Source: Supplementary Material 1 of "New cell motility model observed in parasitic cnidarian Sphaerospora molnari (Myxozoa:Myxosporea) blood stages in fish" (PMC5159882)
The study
The authors examine Sphaerospora molnari, a myxozoan (a parasitic cnidarian) that circulates in the blood of common carp before it forms spores. A blood stage is an outer primary cell enclosing one or more smaller secondary cells; measured in stained smears, blood stages averaged about 26 µm across (range 8 to 49 µm). They study the behaviour of these cells with live video, electron microscopy, antibody labelling and inhibitors.

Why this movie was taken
It is part of the basic description of live blood stages. The preparation is a mix of parasites and carp (Cyprinus carpio) white blood cells, filmed by light microscopy (Olympus BX51) and described as recorded in real time. There is one panel, with no fluorescent marker, printed clock, scale bar or labels, so the frames do not say which cells are parasites. No inhibitor is mentioned for this movie; frame interval, temperature and medium are not given for it.

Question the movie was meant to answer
What do the live blood stages do over time, in shape, surface and position, compared with the cells around them?

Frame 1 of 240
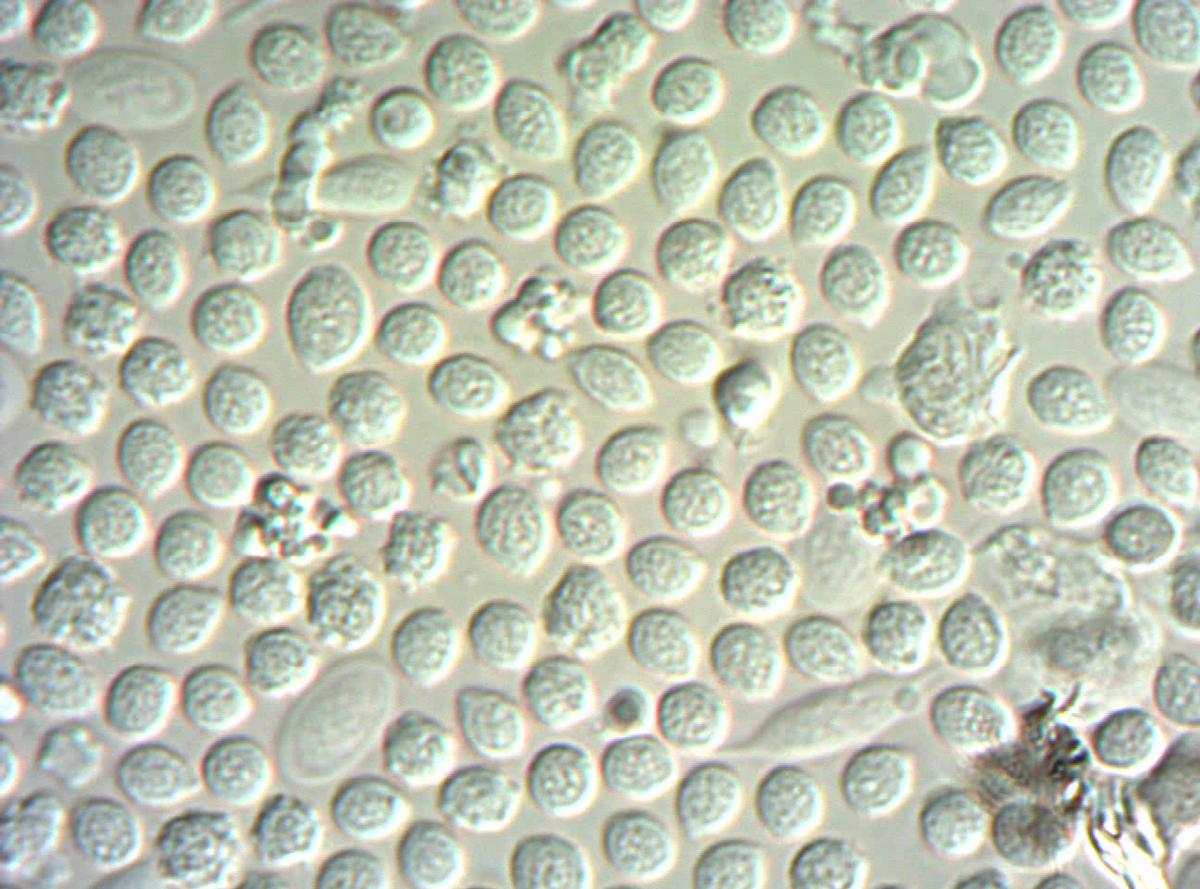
This is a mixed living population of carp white blood cells and a cnidarian parasite reduced to a few cells. In *S. molnari*, an outer primary cell carries secondary cells inside it, so its surface is the parasite's interface with the host: it must take up nutrients, meet or avoid leukocytes, and drive any movement. In other motile cells without cilia, cortical actin deforms the membrane into folds, blebs or protrusions. The movie tests whether the parasite does something similar, with neighbouring host cells as an internal control for drift and flow.

Most cells here are rounded, finely granular and evenly scattered, as expected of suspended leukocytes. The smooth, pale ovals are probably flattened carp erythrocytes, some showing a faint central nucleus. Two cells stand out from both types and are the better parasite candidates: a smooth, strongly refractile one near the centre with a thin process trailing from one end, and a smaller, creased one a few cells away. Both lack the even granularity of the leukocytes. The much larger body with a coarse, folded interior and a ragged margin looks more like a spread or damaged phagocyte, as do the broad, irregular bodies below it, although large blood stages could reach that size. Several clusters of refractile globules could be blebbing or dying leukocytes. A single frame cannot show which surfaces are active; shape change over time should help separate these.

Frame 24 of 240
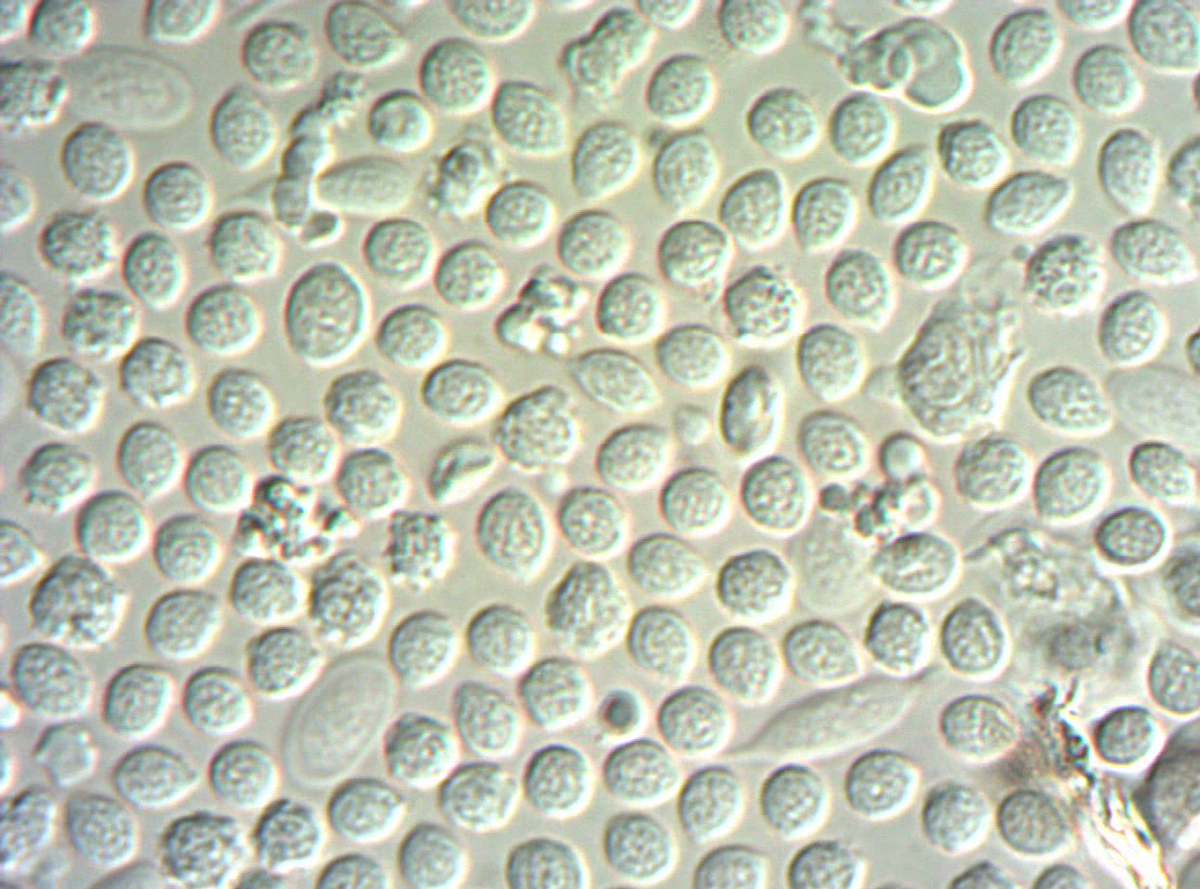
Two small bodies amid the resting leukocytes are now the clear parasite candidates, because they alone keep remaking their surface and turning. The refractile one near the centre begins as a compact cell trailing a thin fin. Within about five frames the fin swings some 110 degrees clockwise round the margin, and it is drawn in by the time the body has become long and narrow. The cell then rounds up around a deep crease, puts out a forked projection that also disappears, and lengthens to an upright ellipse. The smaller one, a few cells away, passes through triangular, notched, compact and fan-like outlines, with thin sheets briefly standing off its edge. Both stay where they were, with no evident net migration.

These fins are probably folds of the primary cell's membrane seen edge-on. That matches the tumbling in place described for this species, in which folds of the primary cell are rapidly reabsorbed and re-formed, with an unusual actin as a driver (PMC10861503); the movie itself does not report actin. Whether the fin travels over the surface or is carried round by a turning body is not settled.

Neighbouring leukocytes hold their shape and spacing, which argues against bulk flow, and cells this size should not tumble so fast by thermal motion alone. The large ragged body changes far more slowly and is more likely a spread or damaged host cell, and the globular clusters keep their arrangement.

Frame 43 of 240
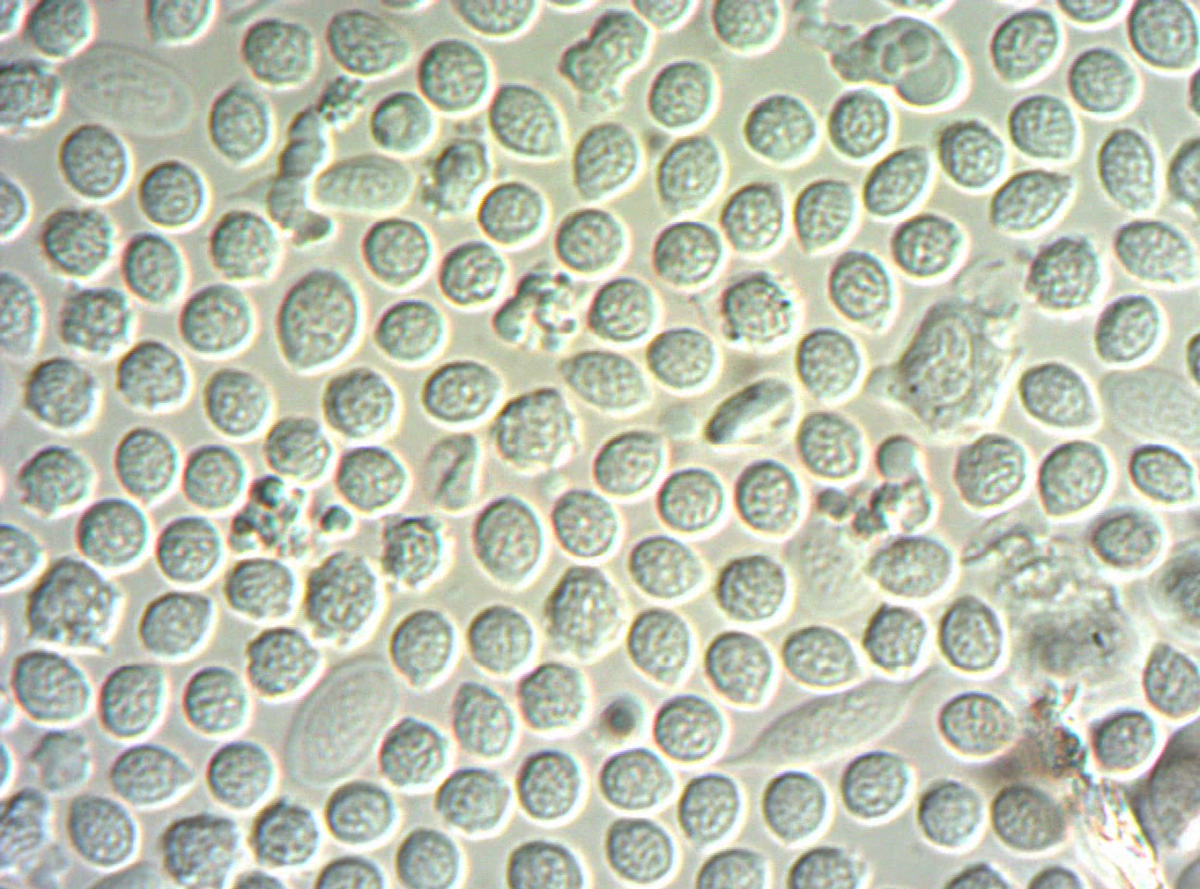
Both candidate parasites keep turning on the spot, and the larger one reverses. Its long axis swings counterclockwise from upright past the diagonal to nearly horizontal in about six frames, then clockwise back through upright to lean the opposite way, each step small enough to follow. Its length changes little while its profile alternates between broad and narrow, so part of the shape change is probably viewing angle, as a flattened or ridged cell turns between face and edge. The body is not rigid, though: at the start of the swing it shortens and a thin spike stands from its margin for three or four frames before vanishing, probably a membrane fold seen edge-on.

The smaller cell folds into a dark wedge with a thin prong, then opens. As it does, a dark ridge that begins along one margin crosses the pale face to the other within about five frames, after which the cell becomes a rod and a creased oval. Either a fold sweeps across the primary cell's surface or the cell rolls about its long axis and carries the fold with it. Folds pushing on the surrounding fluid, probably powered by actin, would turn the whole cell.

Neither cell gains ground, and nearby leukocytes hold their orientation. A lobed cell near the edge of the field rearranges more slowly, so not every other cell is inert.

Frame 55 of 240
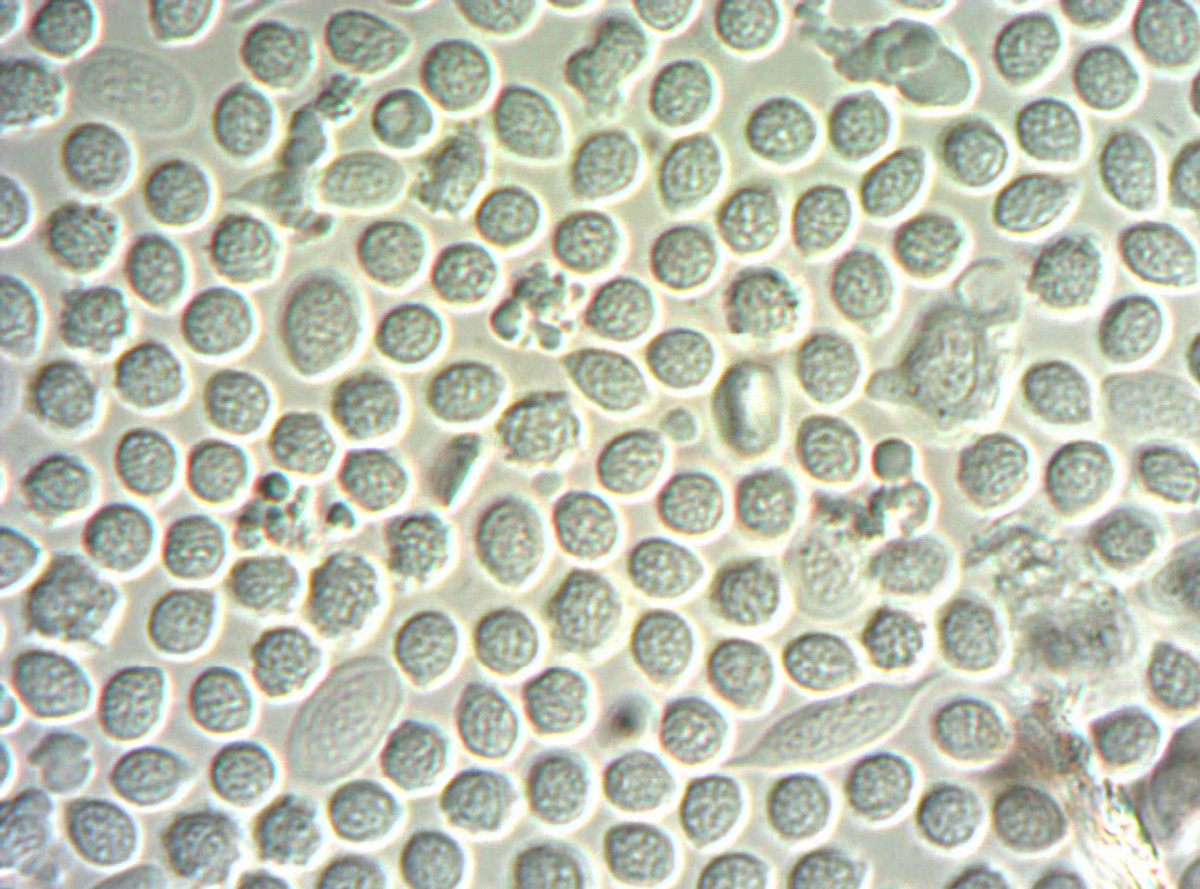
Both candidate parasites go on turning on the spot. The larger one shows a fairly continuous sweep: its long axis passes from diagonal through horizontal to upright, most simply a turn in one direction. The outline also changes on the way. A sharp crease divides the cell early on, then it shortens into a compact body before lengthening again with a bright ridge along it. Folding of the primary cell's surface or a tilt toward end-on view could each explain that shortening.

The smaller cell runs from creased oval to broad triangle, flat bar, small wedge and half-lens. Such changing corners are hard to get from a rigid disc, so membrane folding, probably actin-driven, looks more likely alongside the rotation.

Nearby rounded leukocytes keep their places, so these turns still yield no net travel. Some host cells are also reshaping, but more slowly: a thin, clear veil rounds out from the margin of the large ragged body, and a ragged cell elsewhere lengthens, both probably leukocyte spreading or blebbing.

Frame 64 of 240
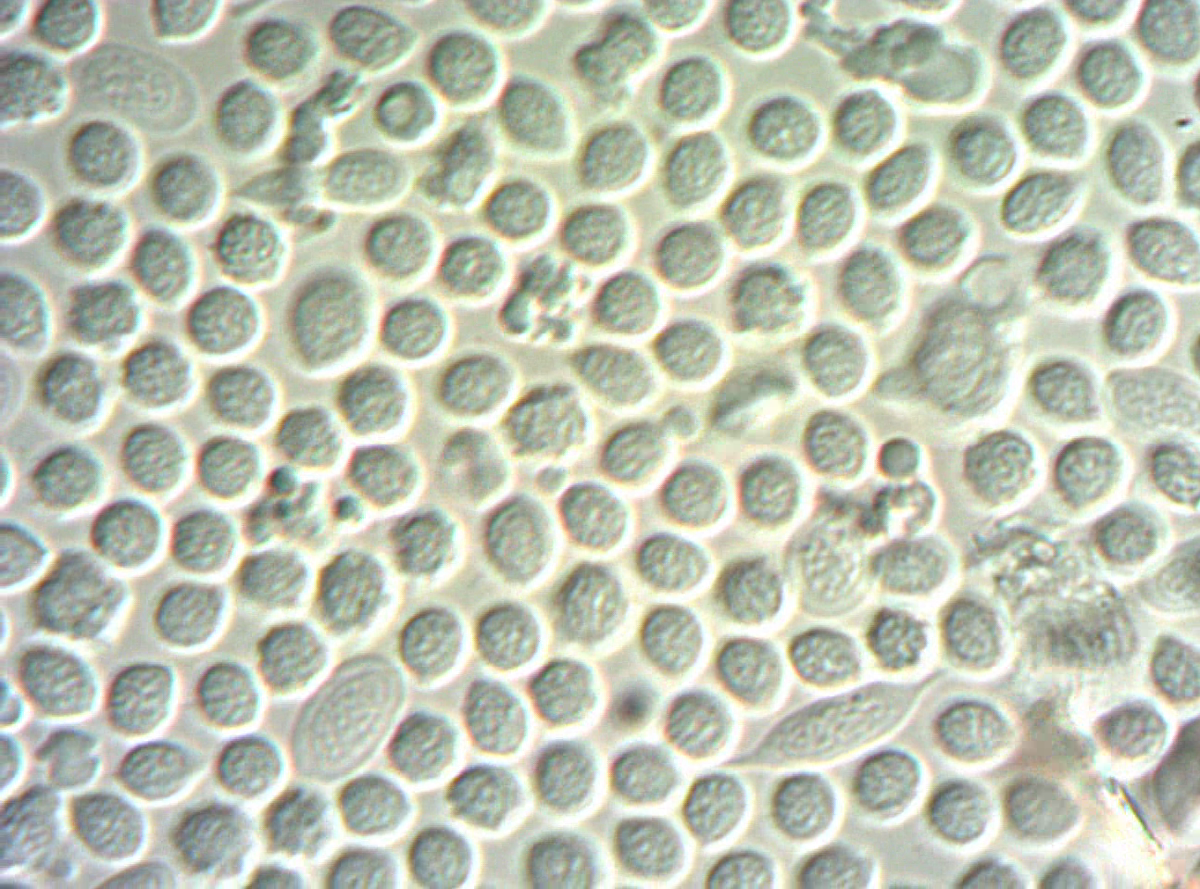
Both candidate parasites keep tumbling on the spot, and the smaller one now shows that much of its "shape change" comes from being a thin, flattened cell. It first appears as a narrow rod, swings steadily from one diagonal through upright to the other, pinches along its length, then opens within a few frames into a broad, pale body about as wide as a leukocyte, with a lengthwise crease. So it is turning about more than one axis, and calling it small partly reflected edge-on views. The pinching and crease still suggest a bent or folded primary cell, although the crease could also mark an internal cell boundary.

The larger candidate narrows from a broad oval to a slim upright profile, passes through a wedge, then widens along a diagonal. A focus shift at the end exaggerates its paleness, but the broadening began earlier. Leukocytes keep their arrangement, so the torque probably arises in the parasites, plausibly from actin-driven membrane folds, without net travel.

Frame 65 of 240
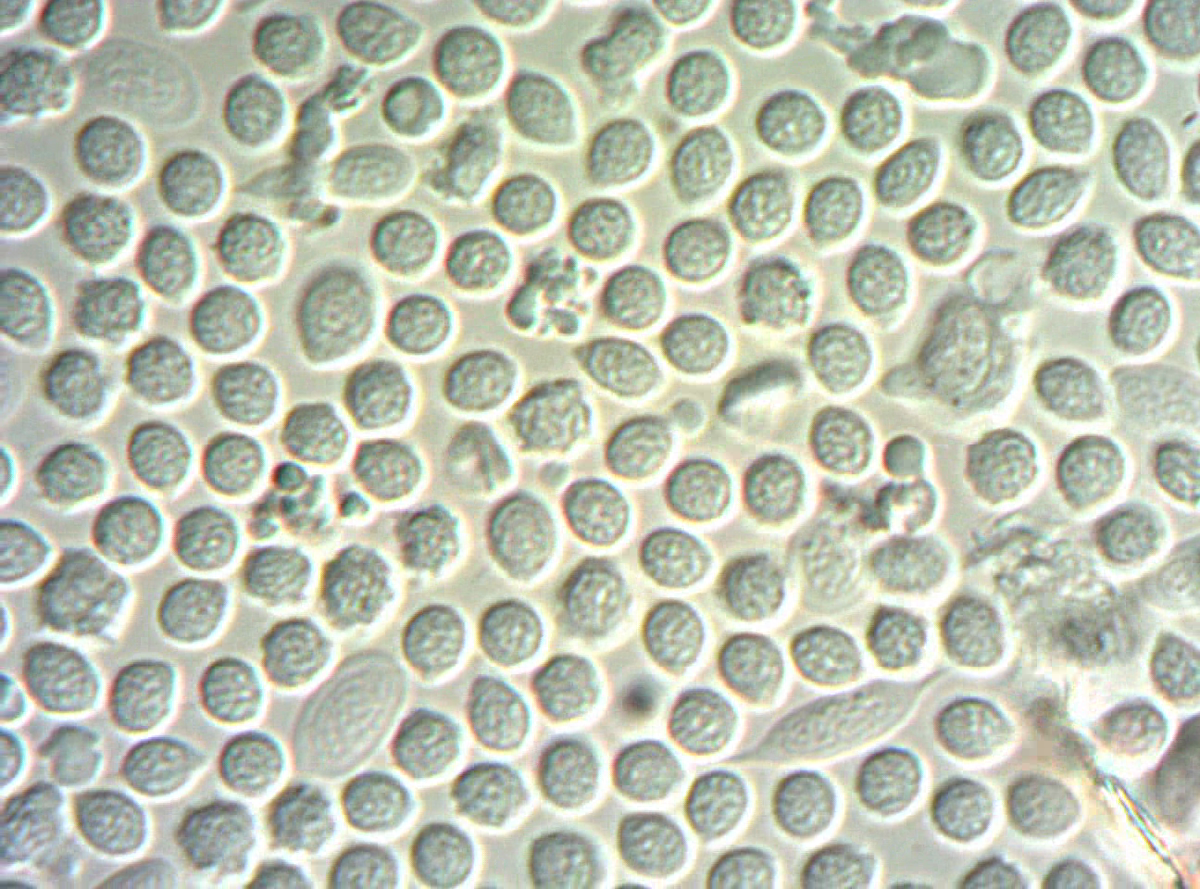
The two candidate parasites barely change in this single-frame step. Nearly every cell sharpens at once and the whole field shifts slightly together, so refocusing and a small stage or fluid movement explain most of the difference.

The sharper view does help interpret their form. The larger candidate keeps its diagonal axis but now shows a crisp, curved edge beside a bright band, with a faint paler part beyond, which fits a thin primary cell tilted or folded along its length. The smaller candidate is still nearly as broad as a leukocyte, so its earlier widening was not just blur. Its crease now resolves into streaks converging toward a narrower end, probably a pleat in the cell surface, although a boundary with an internal secondary cell remains possible.

Neither candidate moves relative to its leukocyte neighbours. The clearer scalloped or pointed margins on some host cells likewise reflect focus, not new activity.

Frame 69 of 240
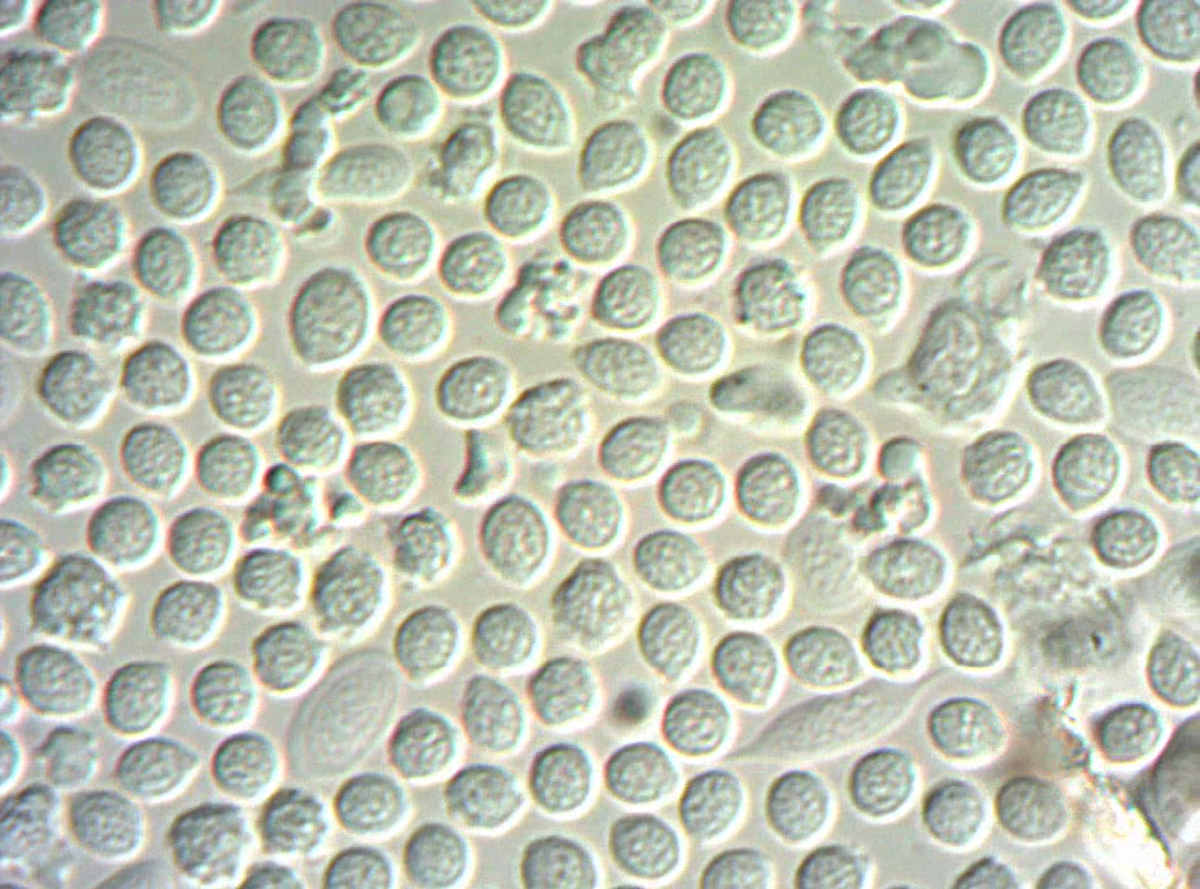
The smaller candidate parasite is now probably bending as well as turning. Within four frames its broad, creased body gives way to a narrow, dark profile with a hollowed side and flared ends, beside a pale strip that may be the rest of a thin cell or only its halo. A rigid, convex disc seen edge-on would not look concave, so the primary cell is probably curling or folding. The central crease is lost as this dark edge forms, which favours a movable surface fold over a fixed boundary with a secondary cell.

The larger candidate swings progressively from its diagonal to almost horizontal, losing its bright band and becoming a smoother, tapered body with a dark patch inside. Rotation with tilt explains this well, although refocusing contributes to the contrast change.

Leukocytes keep their shapes and relative places through the small whole-field shifts, so the motion is still local to the candidates and gains them no ground. Cortical actin remains a plausible driver, not one shown here.

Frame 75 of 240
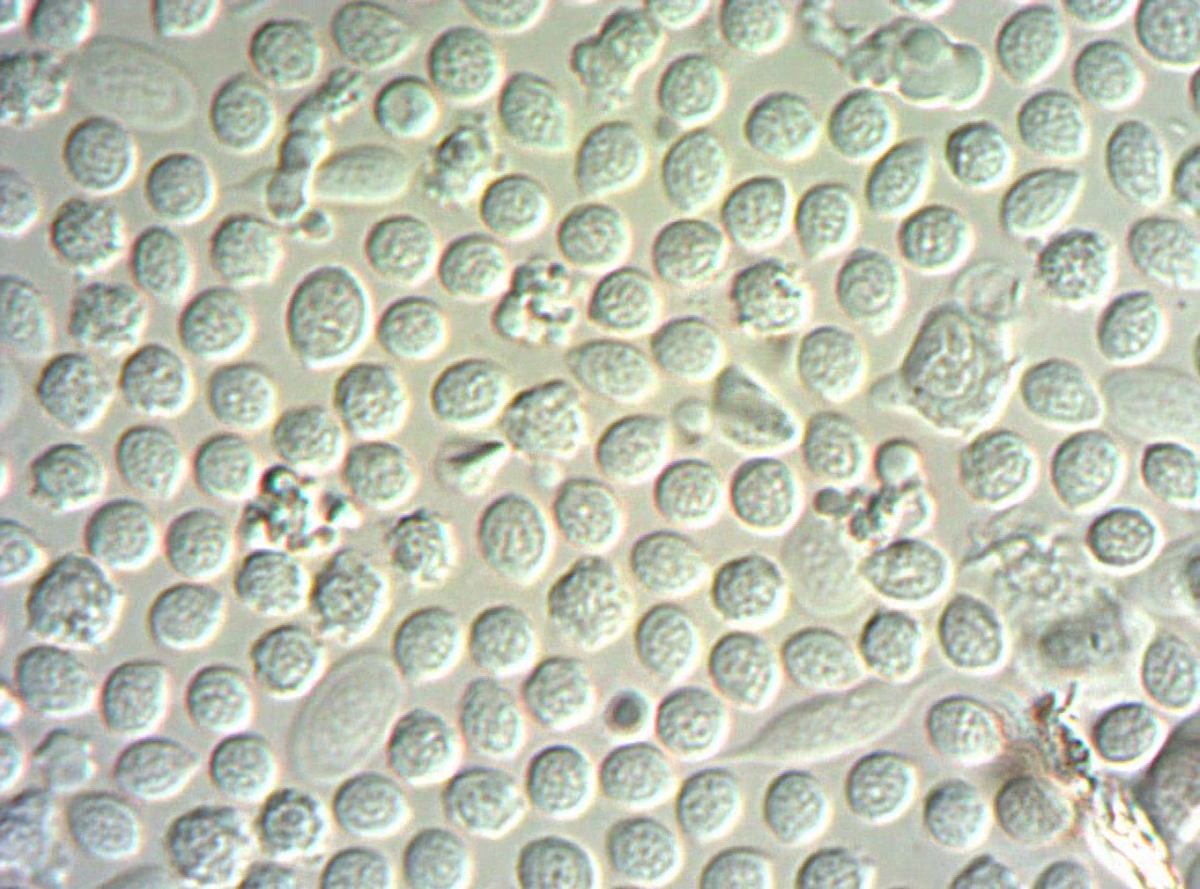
Both candidate parasites turn in the same sense, clockwise as viewed, and their profiles fold or tilt as they go. In the larger one, a dark patch near the tapered end acts as a landmark: that end swings from the side to the top in about three or four frames, so direction is now better supported than when the two ends looked alike. The swing then stalls, and the slim body opens into a straight-edged, angular wedge that leans back toward the diagonal. This fits a thin primary cell tilting while a flap unfolds, though tilt alone could explain part of it.

The smaller cell straightens from its hollowed profile as it rotates from upright toward flat, then becomes a sharp dark edge with a paler flank. Its concavity was therefore transient, which favours flexible bending, probably by cortical actin, over a fixed curved form.

Neighbouring leukocytes neither turn nor lose their places, so a shared flow is unlikely, and neither parasite makes net progress. Sharper host-cell margins again follow refocusing.

